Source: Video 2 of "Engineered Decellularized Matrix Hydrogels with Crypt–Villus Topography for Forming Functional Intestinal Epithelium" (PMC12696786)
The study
The authors make photocrosslinked hydrogels from decellularized small intestine submucosa modified with norbornene (dSIS-NB), flat or molded, and culture human intestinal cell lines on them, comparing growth, coverage and barrier properties with other substrates.

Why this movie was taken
It is part of the live-cell tracking on flat, thick substrates, and shows the Matrigel condition, used as the comparison for dSIS-NB hydrogel. Caco-2 cells (human intestinal epithelial line) were seeded alone on the surface of a set Matrigel layer; the stated seeding density is 1 × 10^5 cells per cm². No drug is mentioned and no fluorescent marker is shown: the images are greyscale, label-free views from an automated microscope inside an incubator (4× objective), with the same position imaged each time. Single panel. Imaging began 3 h after seeding, one image every 3 h; the printed clock (hours:minutes) runs from 03:00 to 294:00. Scale bar 100 µm.

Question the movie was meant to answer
How do Caco-2 cells on a flat Matrigel layer change in arrangement, shape and surface coverage over about 12 days?

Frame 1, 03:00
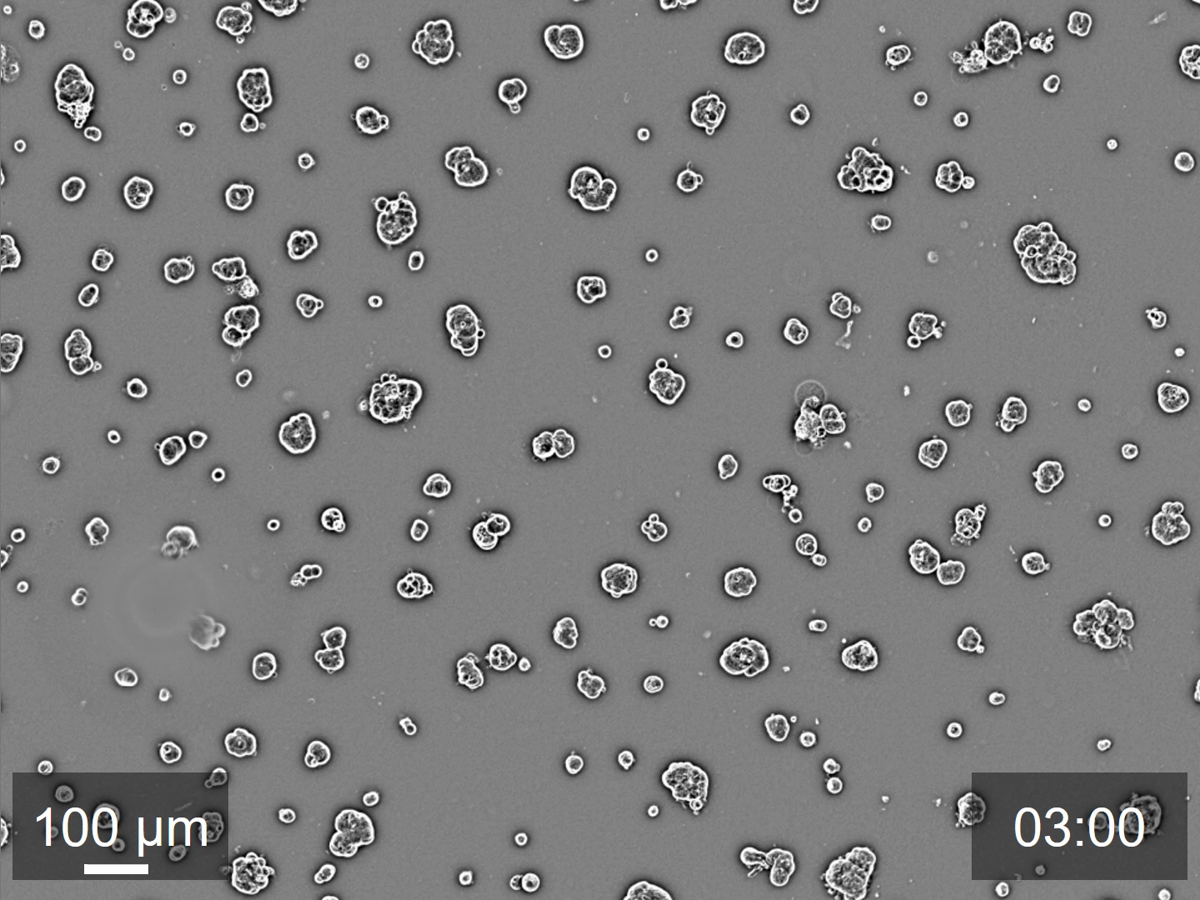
Caco-2 cells are a colon carcinoma line that, once packed into a monolayer, polarizes like absorptive small-intestinal epithelium, with tight junctions and an apical brush border. Here they rest on Matrigel, a soft basement-membrane gel rich in laminin and collagen IV. Two kinds of adhesion compete: integrins gripping the matrix would pull cells flat, while E-cadherin and cortical tension hold neighbours together in compact groups. Soft gels generally give integrins less resistance to pull against, and Matrigel is known to favour rounded, cyst-like epithelial growth. The film therefore asks whether division and spreading will build a continuous sheet or whether the cells will stay in separate colonies.

Three hours after seeding, the cells have settled but hardly spread. Single cells, roughly 20 µm across, remain round with bright refractile edges, and no lamellipodia are evident. Many already sit in clusters, the largest about 100 µm across, with individual cells still bulging from lumpy outlines, so they touch but have not compacted into smooth epithelial islands. The clumps could be remnants of incomplete dissociation or early cell–cell sticking; one frame cannot separate these. Small blebs and fragments beside some clusters are probably from cells damaged during harvesting. Most of the gel is bare.

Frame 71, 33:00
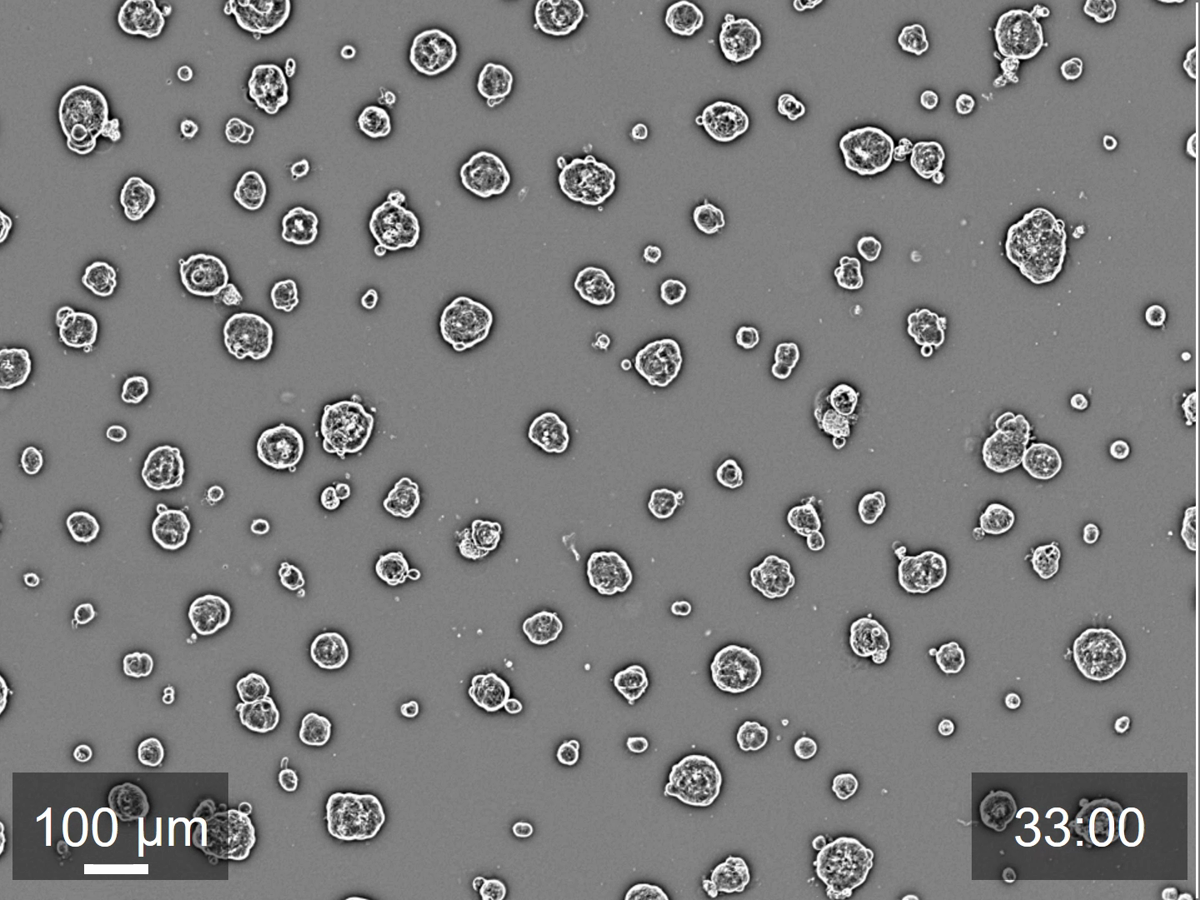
Cell-cell cohesion is winning over spreading. The loose clumps have compacted into smooth, nearly round colonies in which individual cells no longer bulge out. One lumpy cluster was already rounding by 12 h and is now a disc about 85 µm across. Neighbouring clusters also fuse: one touching pair joins by 12 h, passes through a figure-eight around 18-21 h, and is almost a single rounded body by 27-33 h. Other aggregates are still making contact at 33 h.

Such droplet-like rounding is typical of cohesive tissue, where E-cadherin contacts and actomyosin tension at the free edge shrink exposed surface. That fusing colonies can round up together suggests only a weak hold on the gel. Sticking therefore clearly builds colonies after seeding, though it doesn't settle how the first clumps arose.

The tissue is also growing. Small colonies that touch no neighbour widen by about a quarter in 30 h, roughly what one round of division would give if they keep their shape, though some flattening could contribute. Many single cells widen too, typically from about 20 to 25 µm, yet stay round without lamellipodia. Most Matrigel remains bare.

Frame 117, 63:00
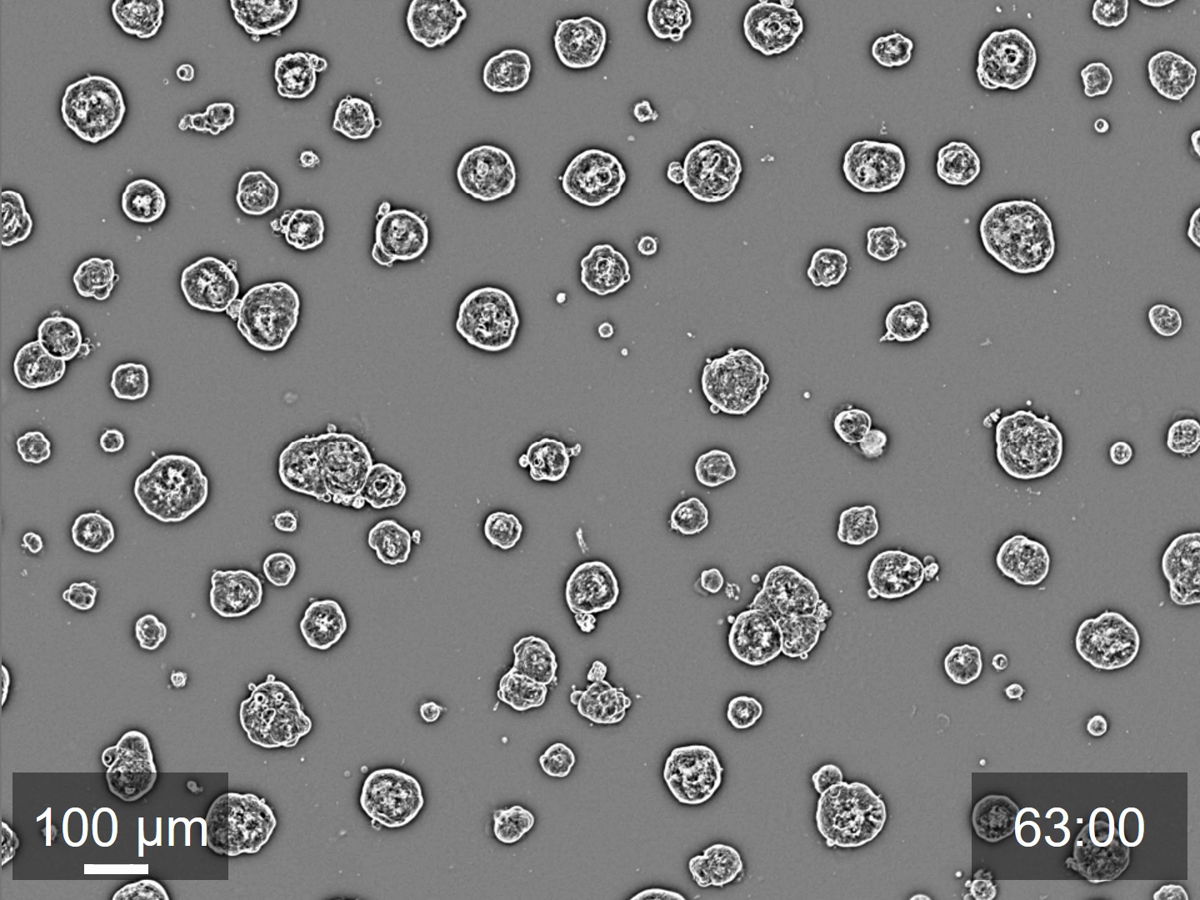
The colonies keep growing as well as fusing, but as compact bodies rather than a sheet. Several keep to themselves and still widen, for instance two near the centre of the field that go from about 75-80 to 90-95 µm, and one isolated single cell becomes a small lumpy colony by 60 h. Small colonies gain proportionally more than large ones, as expected if larger colonies thicken or lose more cells. Division inside cohesive groups is the likeliest cause, though mitoses are not resolved and some flattening could add width. Some single cells remain almost unchanged, so proliferation is uneven.

Fusion continues: a left-hand pair touches by 36-39 h, forms a figure-eight by 45 h, has only slight side notches by 48 h and is a single disc about 110 µm across by 57 h. Whole colonies also shift tens of micrometres to join neighbours, fitting weak anchorage; gel contraction could contribute.

Pooling cells into rounded bodies spends growth on larger, probably thicker colonies, leaving most Matrigel bare. Rings inside some could be vacuoles or early lumens. Granular debris beside one small cluster probably marks dying cells.

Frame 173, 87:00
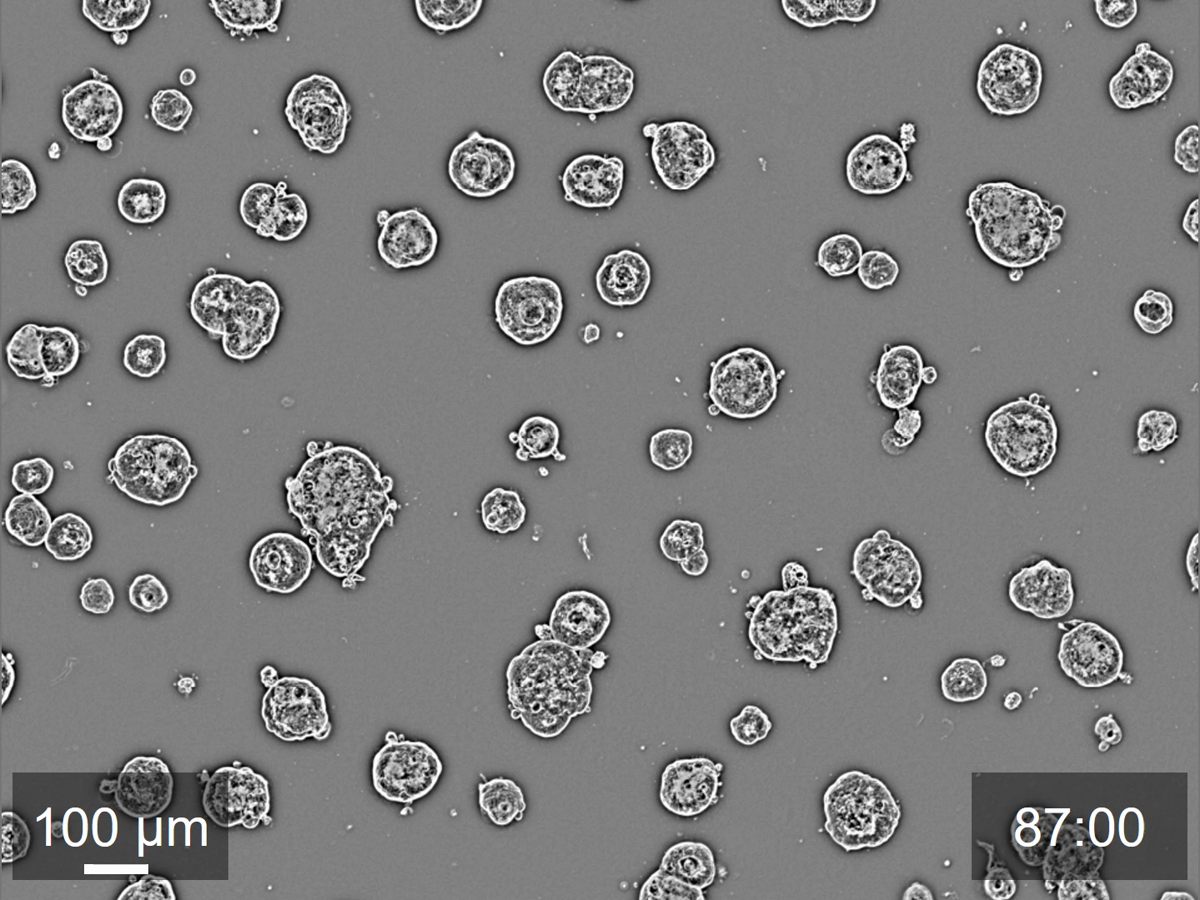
Coalescence now dominates, leaving clearly fewer, larger bodies on the gel. The three-part cluster left of centre rounds into one body by 75 h, then takes in a small colony from below as a lobe by 87 h, reaching about 160 by 200 µm, while another colony comes to touch it. Below centre, a pair joins its neighbour at 66 h and forms one mass by about 75 h. Single cells are also captured rather than spreading. Fusion speed varies: one large pair, adjoining since 63 h, is still notched, perhaps because more tissue must rearrange or its junctions are stiffer.

Growth has slowed but not stopped. Small isolated colonies still widen by about 15-20% in 24 h and larger ones by 5-10%, probably by division, so merging drives the biggest size gains but not all of them; height is unseen. Colonies shift relative to nearly stationary debris, which argues against whole-gel drift; local gel deformation or weak motility could bring them together.

Clearer concentric rings suggest lumens or doming, unproven here. Rounded cells on the rims could be extruded, dying or newly attached.

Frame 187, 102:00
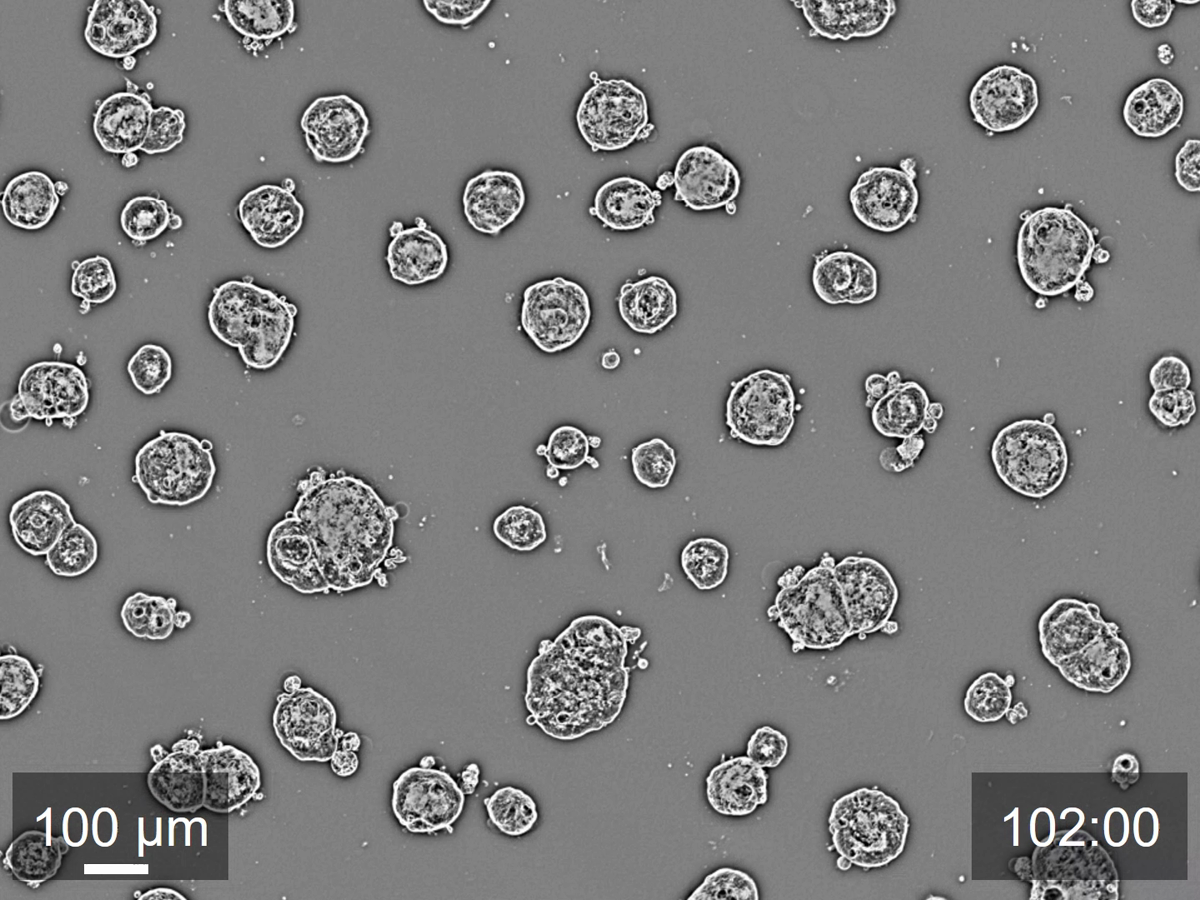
The colonies are still pooling their cells by fusion, and the Matrigel between them stays mostly bare. Below centre, a two-part mass loses its seam and becomes one oval about 155 by 190 µm by 102 h. Right of it, two bodies about 30 µm apart at 87 h touch by 90 h and share one mass, still seamed, by 102 h. The large body left of centre draws its touching neighbour in as a lobe. Contact thus forms quickly, the outline then rounds, and the inner seam goes later, probably as cells exchange neighbours under edge tension. The notched upper-left pair remains notched after some 39 h.

Isolated colonies now barely widen, so proliferation is slow, balanced by loss, or adding height. Debris shifts here too, so only distances between colonies show real approach.

The inner rings behave differently from colony to colony. In a large central colony the ring fades by 93 h, though focus may contribute; its smaller neighbour keeps a ragged one; and a new ring about 50 µm across appears by 102 h inside the lobe just taken in by the large left body. They could be cavities, folds or denser cores. Round cells still stud many rims, consistent with shedding.

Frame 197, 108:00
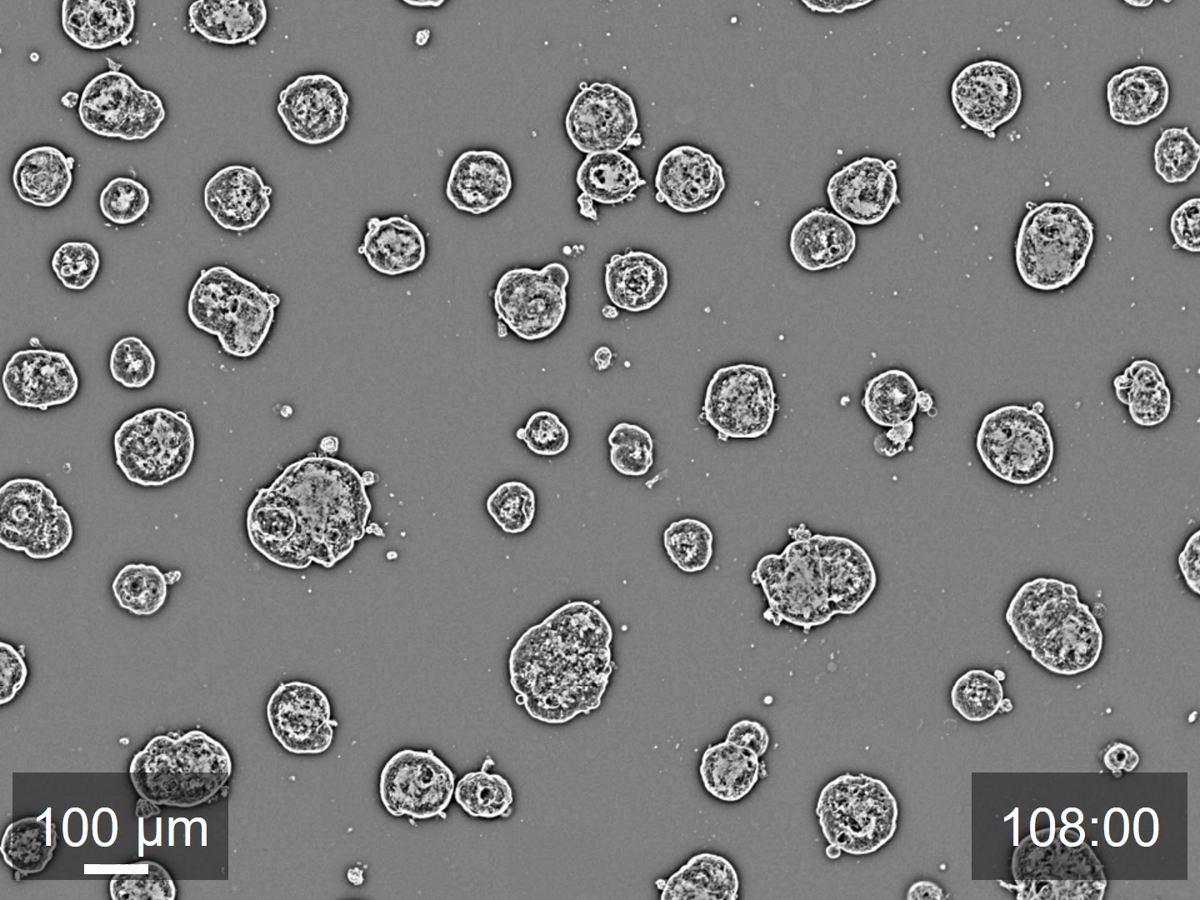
Fusion speeds up while the colonies also lose much of their fringe of loose round cells. The fringe thins on many colonies at once by 105 h, pointing to a shared disturbance such as a medium change washing off weakly held cells; this fits shed or dying cells better than a growing edge, though some may have been absorbed.

Two neighbouring pairs, one at upper centre and one at upper right, then close about 30 and 50 µm between 105 and 108 h and touch. Movement that fast and directed suggests pulling through the soft gel or very loose anchorage. Older contacts mature too: seams fade in several joined masses, and the left-edge figure-eight becomes one notched body. The notched upper-left pair still resists rounding.

One central colony gains a clear, smooth blister about 40 µm across by 105 h, still there at 108 h. It could be fluid-filled, or a swollen dying cell. Most Matrigel stays bare.

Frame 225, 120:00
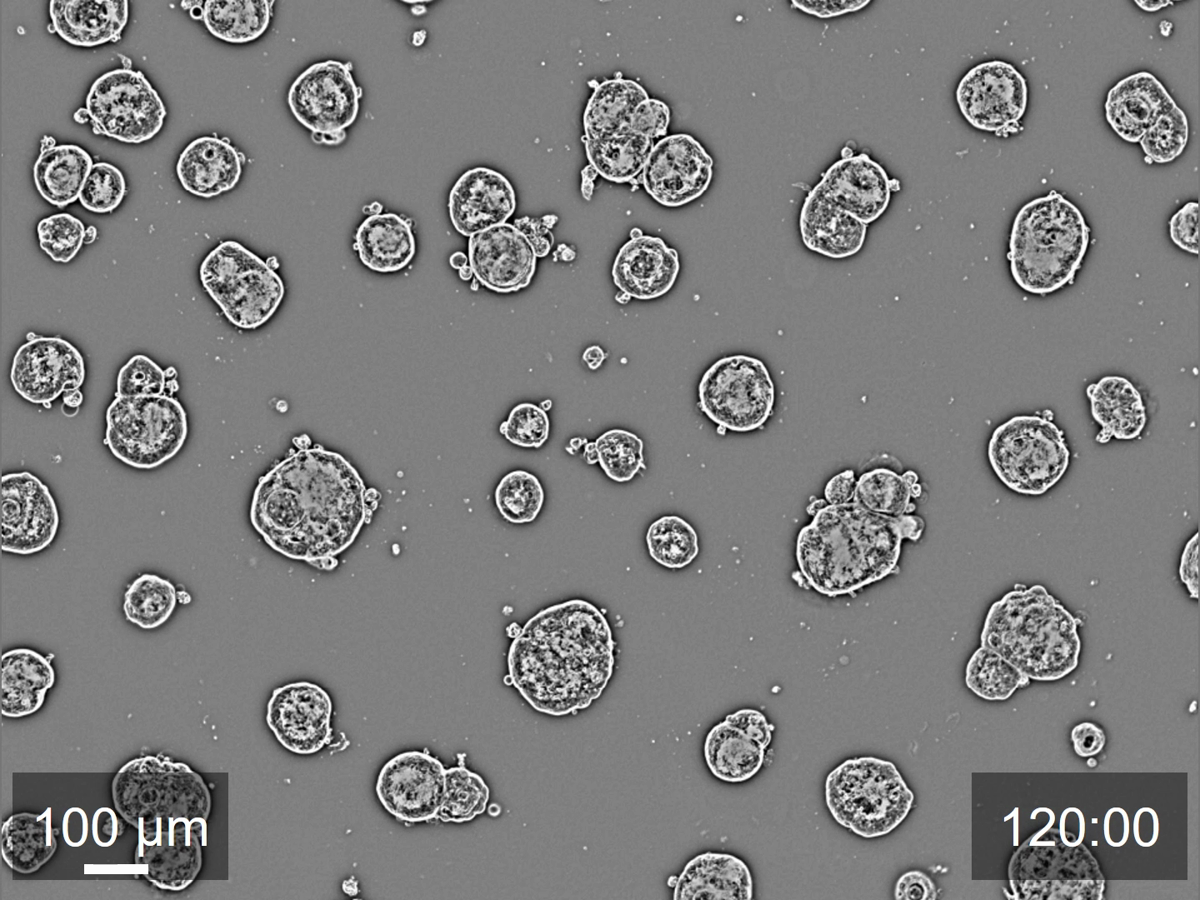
The colonies are drawing together over longer distances, and older unions are finishing their rounding. Right of centre, a colony and its attached small cells travel as a unit toward the fused mass below, which also shifts to meet it. They close roughly 100 µm in 12 h and touch by 120 h. At least three other pairs make contact, including one at lower right across about 50 µm of bare gel. No protrusions bridge the gaps, so traction transmitted through the soft gel is a plausible cause, with weakly anchored colonies sliding toward each other; short-range adhesion alone could not act this far.

The notched upper-left pair finally becomes a smooth oval, so its rounding was slow rather than blocked. Large masses left of and below centre also become rounder without clearly widening, as edge tension would predict.

The blister is gone from its original site by 111 h, and small round bodies gather on that side. This favours a swollen, dying cell over a stable lumen, although colony rotation is possible.

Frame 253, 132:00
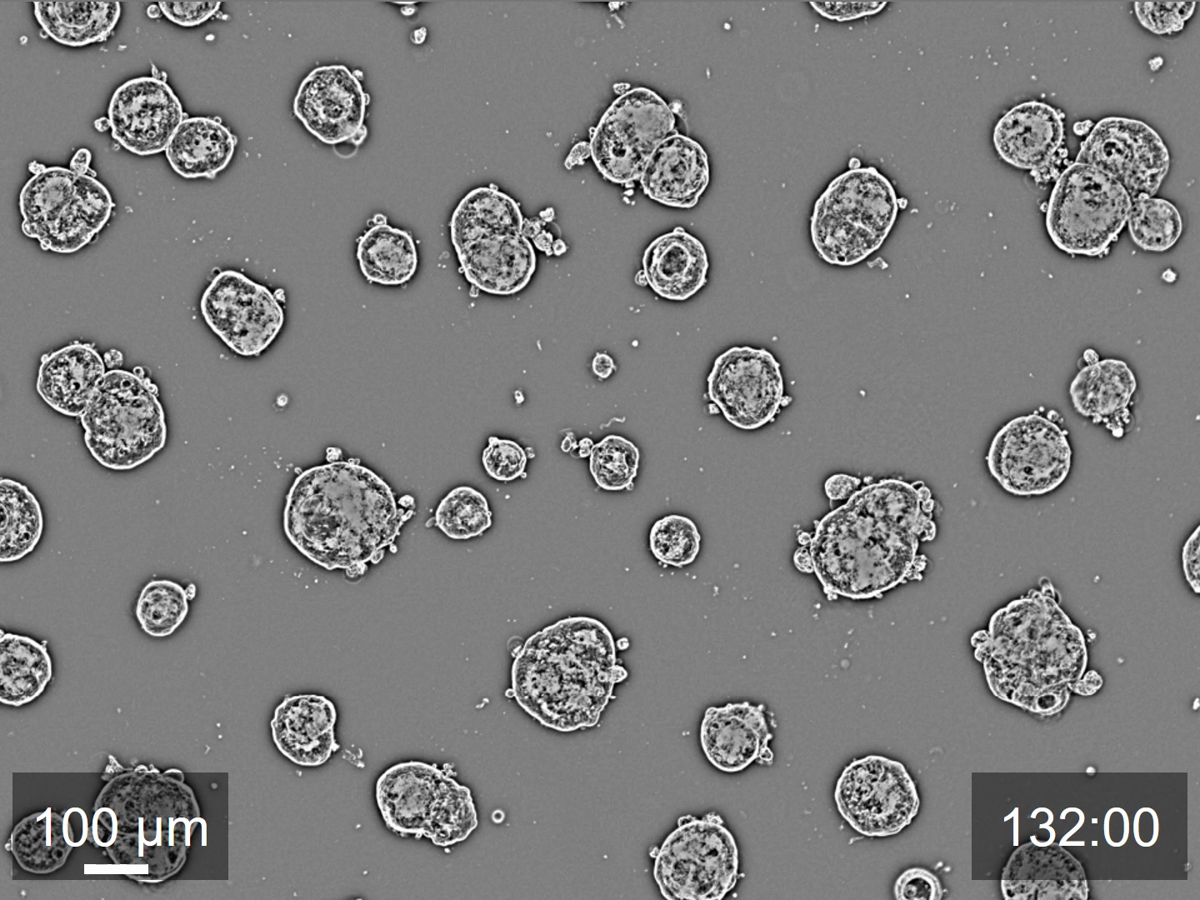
The colonies are converging into local gathering points, and older contacts quickly lose their seams. At upper right, the oval meets its two-lobed neighbour by 126 h; a small colony joins by 132 h, and a fourth closes in. At upper left, three bodies become one mass. The large body left of centre and a small colony to its right shorten a bare gap from about 200 to 60 µm in 12 h, too far for surface adhesion alone. A nearby speck hardly moves as the large body shifts about 60 µm, suggesting that it slides over the Matrigel rather than being carried with it, perhaps guided by strain its neighbours put into the gel.

That body's inner ring sits where its captured neighbour entered. It was smaller than that neighbour when it first appeared, so it is not simply the neighbour's old outline; it widens from about 60 µm at 120 h to 70 µm at 126 h, then blurs by 132 h. A cavity, or a core of captured tissue loosening into the rest, would both fit. At lower right, a small ringed body reaches a large colony, where a ring then appears inside the margin, probably by incorporation. Isolated colonies barely widen, so merging still drives size.

